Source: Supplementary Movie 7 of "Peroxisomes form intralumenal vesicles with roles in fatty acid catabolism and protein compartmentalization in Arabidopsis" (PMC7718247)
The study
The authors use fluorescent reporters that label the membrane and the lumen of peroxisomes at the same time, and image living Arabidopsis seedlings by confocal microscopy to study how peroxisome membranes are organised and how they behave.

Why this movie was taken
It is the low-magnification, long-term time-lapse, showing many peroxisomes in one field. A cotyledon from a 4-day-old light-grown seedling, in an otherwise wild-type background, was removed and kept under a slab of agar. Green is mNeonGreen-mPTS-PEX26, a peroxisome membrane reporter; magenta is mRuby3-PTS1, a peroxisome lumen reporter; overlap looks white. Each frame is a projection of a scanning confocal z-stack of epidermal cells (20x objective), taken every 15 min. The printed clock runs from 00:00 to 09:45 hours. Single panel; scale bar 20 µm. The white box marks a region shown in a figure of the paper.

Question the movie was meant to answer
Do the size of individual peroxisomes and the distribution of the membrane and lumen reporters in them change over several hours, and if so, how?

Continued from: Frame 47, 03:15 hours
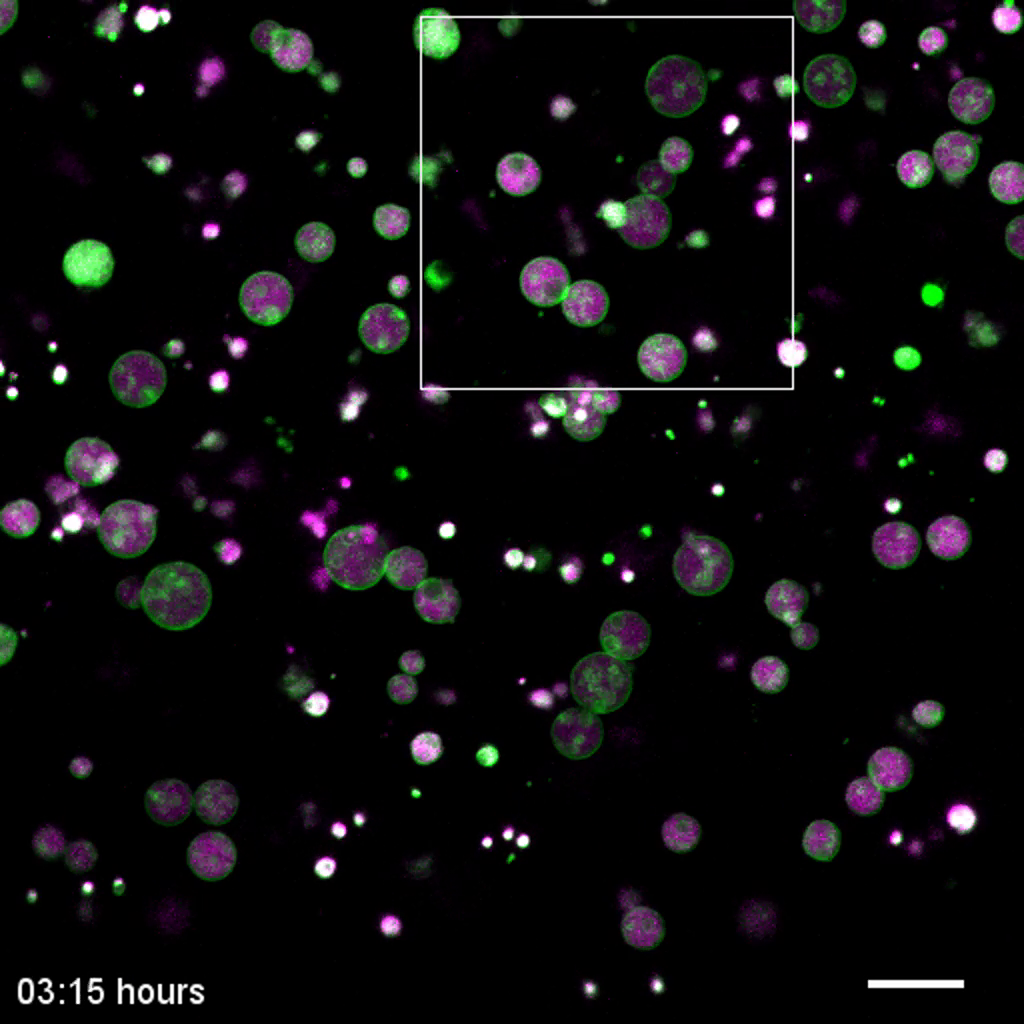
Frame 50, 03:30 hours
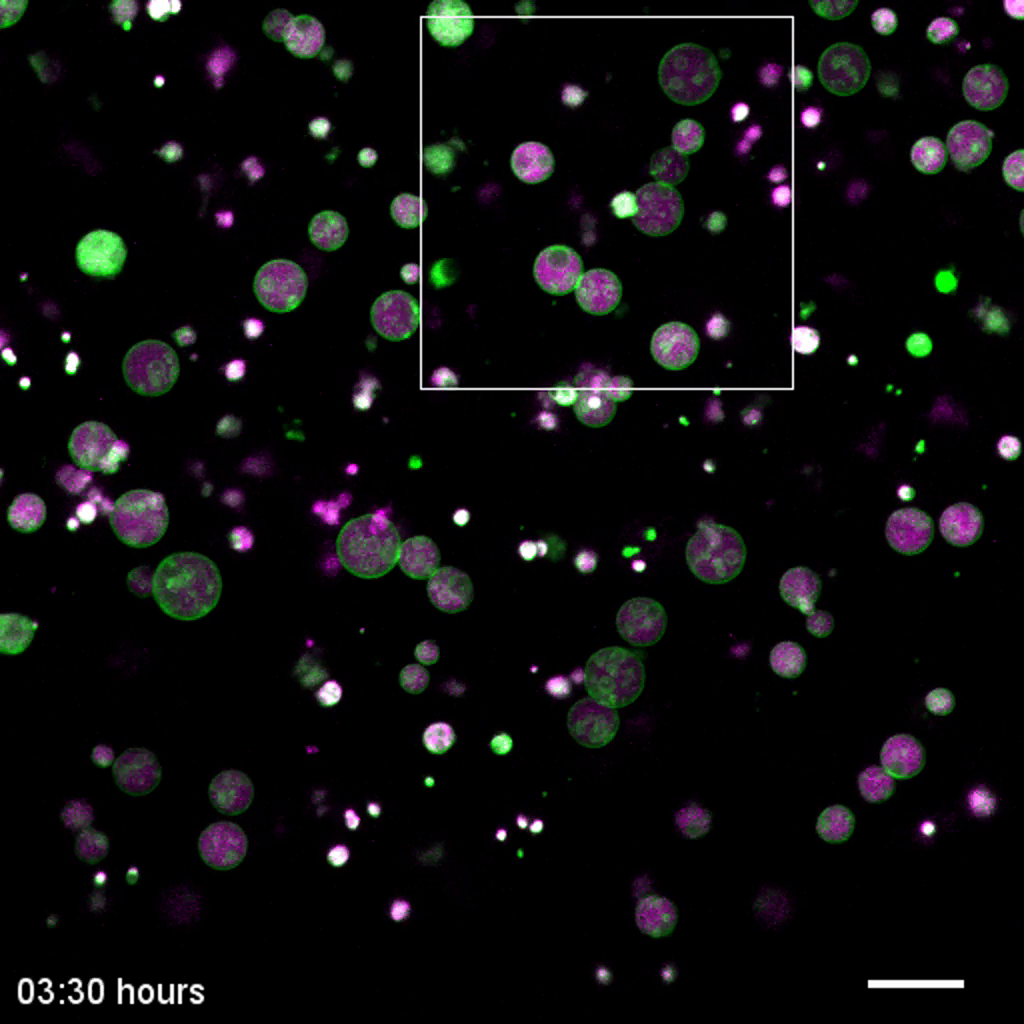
The large peroxisomes, still shrinking too slowly to see within one interval, change partners. In a group of three outside the box, one leaves the neighbour it was touching, travels about 10 µm relative to the tissue and comes to rest beside a small peroxisome. It stays intact, again fitting intermittent cytoplasmic streaming, while most other chains hold.

Inside the hosts, the large lumen-poor compartment of the boxed pair crosses from the contact with its partner to the far side, keeping its membrane ring. In another peroxisome below the box, a branched patch of membrane reporter resolves into separate rounded compartments, supporting the idea that such patches are crowded vesicles.

Not every internal patch is internal, however: a bright patch overlying one peroxisome now protrudes beyond its edge as the host shifts about 2-3 µm, so it was probably a separate neighbour seen in projection.

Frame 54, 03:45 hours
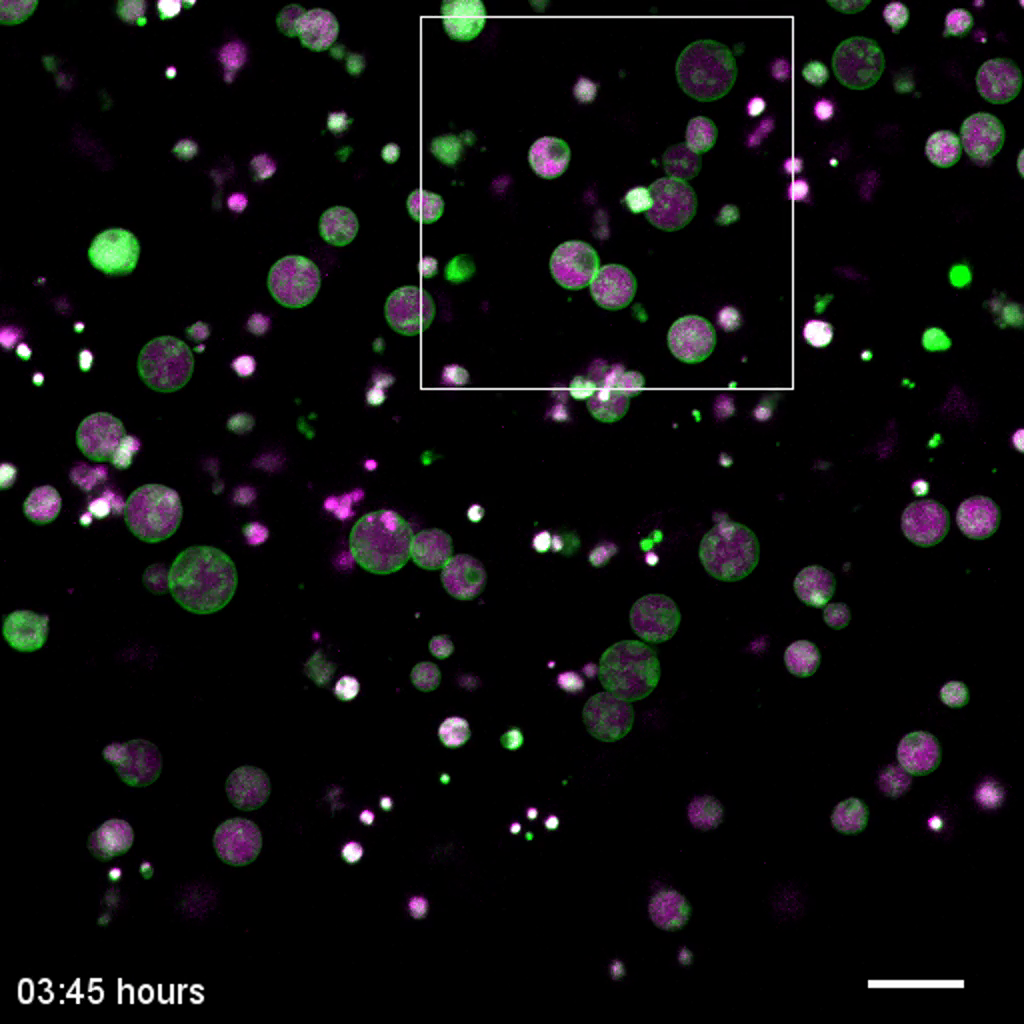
The compartments inside the large peroxisomes keep moving while their hosts hold their size. In the boxed pair, the large lumen-poor compartment travels back from the far rim to the side near the partner, still ringed by membrane reporter. The lone peroxisome above it now shows a rounded lumen-poor area against one edge, and the end member of a three-peroxisome chain shows a clear membrane ring. Both were probably brought into view by reorientation or circulation, since no inward budding is seen.

The first member of that chain gains lumen-rich spots within its outline, close to a cluster of small lumen-rich peroxisomes. One or more of these may lie over it rather than inside it.

Among the faint peroxisomes farthest from the box, one moves about 7 µm relative to the tissue and now overlaps its neighbour. Both outlines can still be made out, so this is not clear fusion. Several membrane-rich bodies change shape, one from round to blunt-cornered, so they may deform more easily than the spherical, lumen-filled peroxisomes.

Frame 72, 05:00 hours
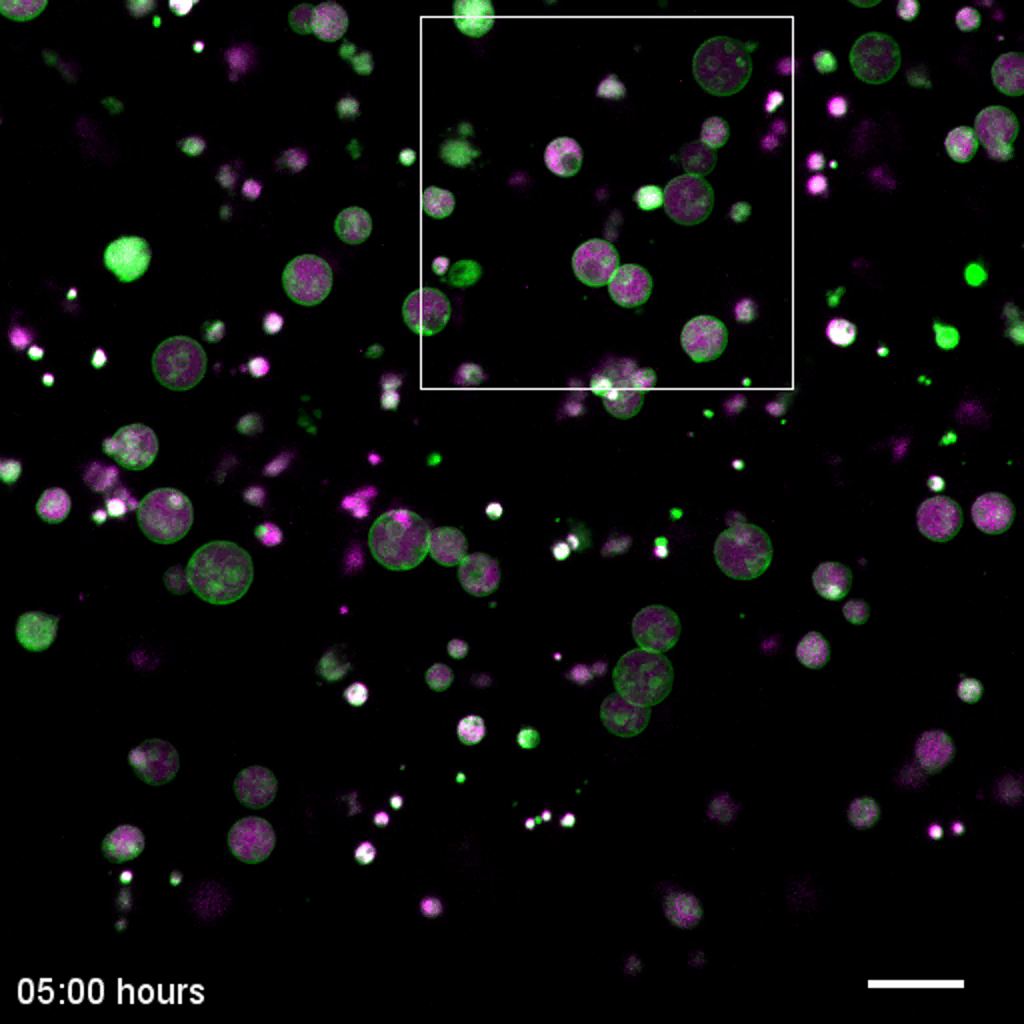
The large peroxisomes keep shrinking while small neighbours move across their surfaces without fusing. Most large outlines are about 2-5% narrower than at 03:45 and about 15% narrower than at the start. The lone peroxisome in the box loses about 12%, while the lumen-poor compartment inside it stays about 3.5 µm wide and so fills more of its host.

Outside the box, a bright body attached to one side of a large peroxisome crosses its face from about 04:15 and emerges on the opposite side by 04:45. It stays distinct, so the two are probably tethered or pressed together, with the small body sliding or the host rolling. In the first member of the nearby chain, the lumen-rich spots move to the rim and bulge past it, supporting the view that they overlie it.

Internal compartments also persist. One peroxisome shows a membrane ring near its centre at 04:15 and again at 04:45 and 05:00, probably a vesicle, while the large compartment of the boxed pair becomes less distinct at 05:00, which reorientation could explain.

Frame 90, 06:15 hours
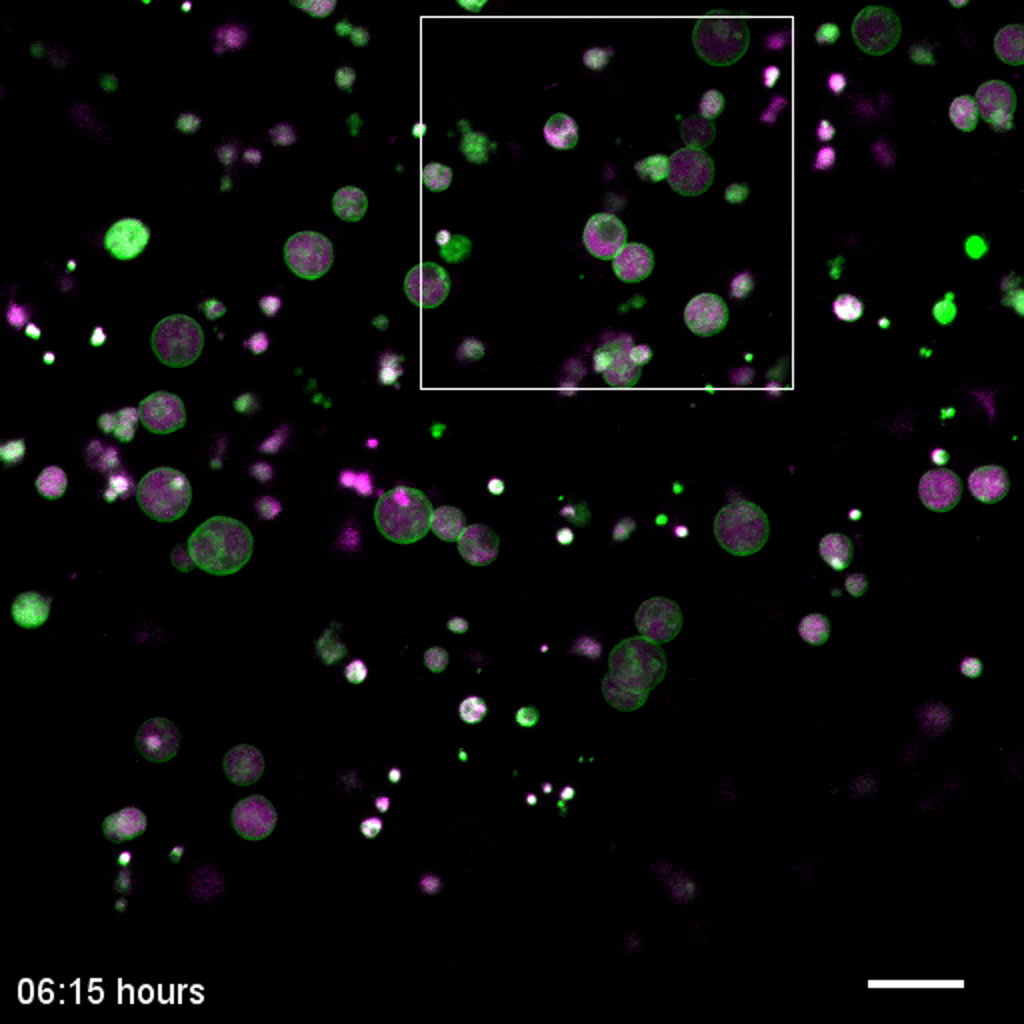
The large peroxisomes keep narrowing at a steady pace. Most clearly outlined ones are about 4-7% smaller than at 05:00, and about a fifth of the starting diameter is gone, roughly half the volume if they are spheres. Slow loss of content and boundary membrane must accompany this, but no membrane is seen leaving them. The largest peroxisome, round until about 05:00, now tapers toward a small body attached to it, so its boundary is slackening or being pulled there.

In the boxed pair, the lumen-poor compartment is distinct again by 05:15, moves within its host, and lies near the centre at 06:15 with a clear membrane ring. Its fading at 05:00 was therefore probably reorientation, and the vesicle has outlasted hours of movement.

Contacts still do not become fusion: in the chain of three outside the box, the end member slides partly across the middle one, yet both outlines remain. Another large peroxisome shifts about 6 µm, exposing a cluster of small membrane-rich bodies that probably overlay it. Membrane-rich bodies change shape more: one beside a boxed peroxisome gains a dim shoulder by 05:30 and becomes irregular by 06:15, through deformation or an overlapping neighbour. Fading in the lower-right tissue probably reflects changing depth.

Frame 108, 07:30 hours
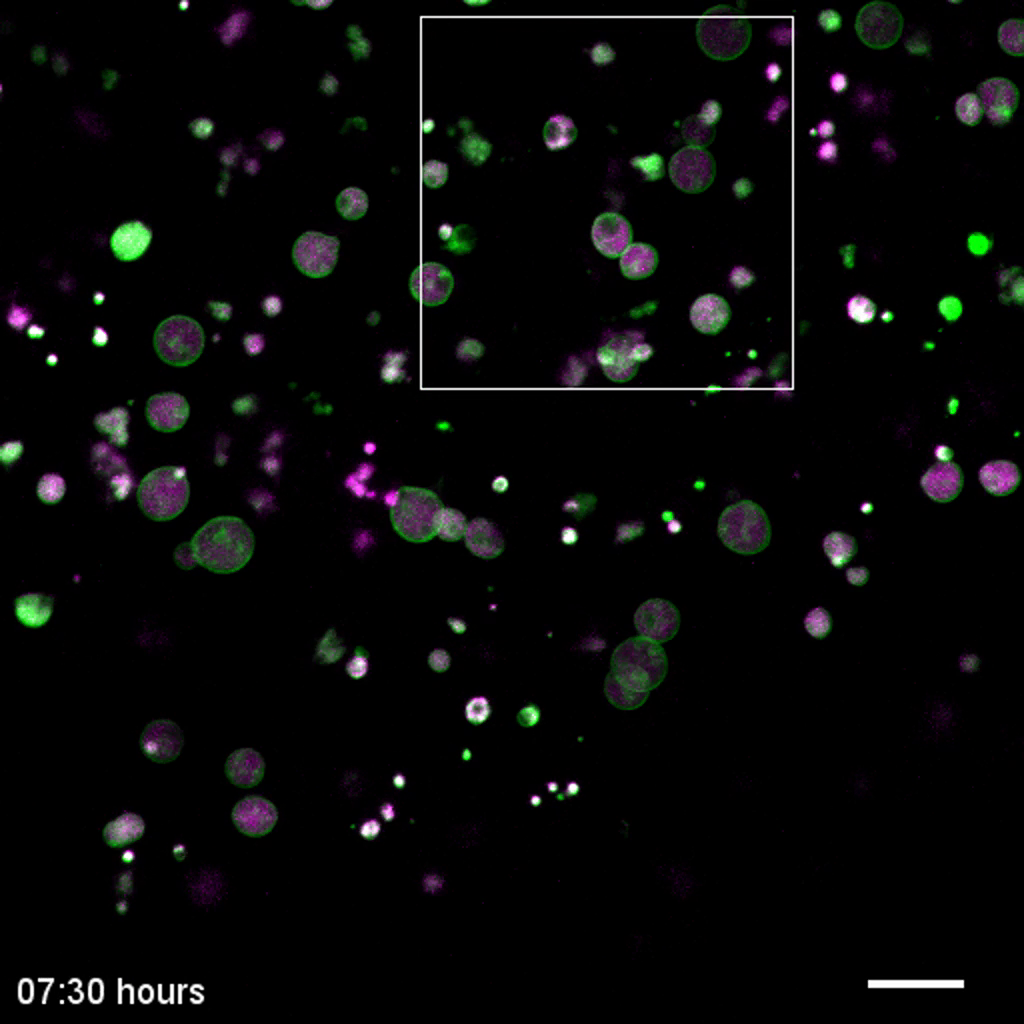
The large peroxisomes are still shrinking. Most clear outlines are roughly 2-8% narrower than at 06:15, in line with the earlier drift, though a few barely change. Most stay round, so they are probably losing surface membrane along with volume, outward or into internal vesicles, but neither route is visible. The largest stays tapered toward its attached small body, and the head of the nearby chain shows a corner at 07:30, so membrane removal may lag in some.

The boxed vesicle moves against the partner contact by 07:00, then crosses to the far side by 07:30, keeping its ring. A compact peroxisome now shows a lumen-poor centre inside a bright ring, so such compartments are probably not limited to swollen ones.

Two large peroxisomes far from the box meet at 07:00 and part again by 07:15, both intact. A lumen-rich spot over the head of the central chain ends at its outer edge as the host shifts about 2 µm, suggesting a small neighbour overlay it.

Membrane-rich bodies keep reshaping: one loses an attached knob by 06:30, another becomes cup-like. They probably have less lumen to hold them spherical.

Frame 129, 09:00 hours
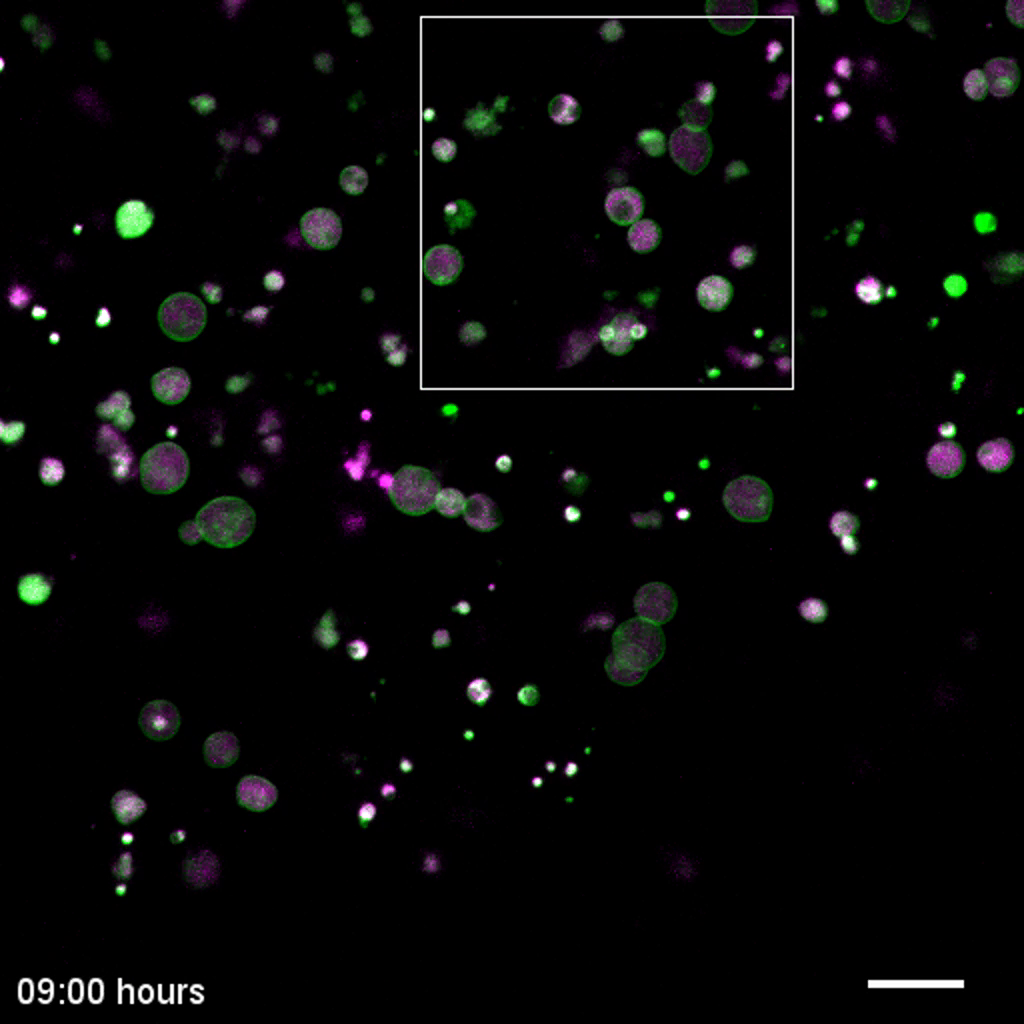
The large peroxisomes keep shrinking, and more of them no longer hold a sphere. Most clear outlines are about 5-12% narrower than at 07:30, faster than before. One boxed peroxisome that was nearly round is now teardrop-shaped, another beyond the box has a blunt corner, and the largest remains egg-shaped. If volume falls faster than surface membrane is removed, a slackened boundary could bend where cytoplasm, cytoskeleton or neighbours push or pull on it. Neither membrane removal nor such a force is visible.

The bright spot at the rim of another large peroxisome stays there until 08:45, then lies about 2-3 µm beyond it at 09:00, with the host intact. It was probably a docked small peroxisome that moved off; budding is less likely, because it was already compact and far brighter in both reporters than its host.

The boxed pair, in contact for hours, comes slightly apart at 08:15-08:30 and is touching again by 09:00, so even this long contact was not fusion. Its lumen-poor vesicle returns near the centre with its ring, while the host narrows. Most chains hold without fusing, and membrane-rich bodies remain irregular and lumen-poor.

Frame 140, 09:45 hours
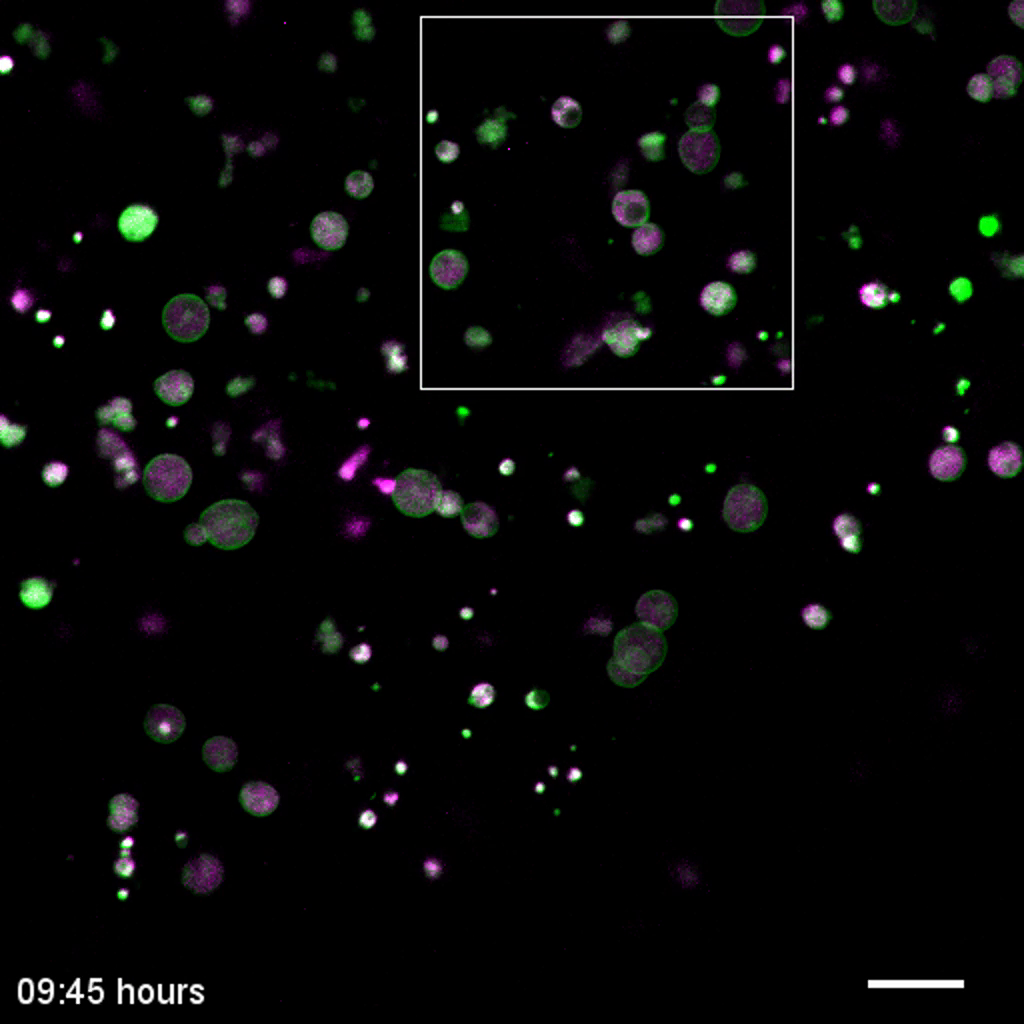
The large peroxisomes narrow by about another 3-7% in these 45 minutes, so shrinkage has not stopped. Their distortions mostly persist: the boxed teardrop loses its point but is still slightly elongated, the blunt-cornered one outside becomes a smooth oval, and the largest stays egg-shaped with its narrow end toward its attached small body. Local corners thus come and go, as from passing pushes or pulls, on boundaries that stay slack, as expected if volume falls faster than membrane is removed; neither is measured directly.

The boxed pair's vesicle moves from the centre back against the side facing the partner, its membrane ring intact. A compact membrane-rich body now has a rimmed, reporter-poor compartment filling much of it, with the rest pressed into a crescent. This again fits enclosed vesicles in smaller peroxisomes, too.

One triangular peroxisome far from the box resolves into two touching lobes, more likely by separation of overlapped neighbours than by division, because a smaller peroxisome already overlay another there hours earlier. The central groups stay together without visible fusion. Over the whole movie, the large peroxisomes lose about a third of their diameter, and the membrane reporter inside most of them goes from coarse rings and patches to a finer, more even spread; membrane-rich bodies shrink too but remain lumen-poor.

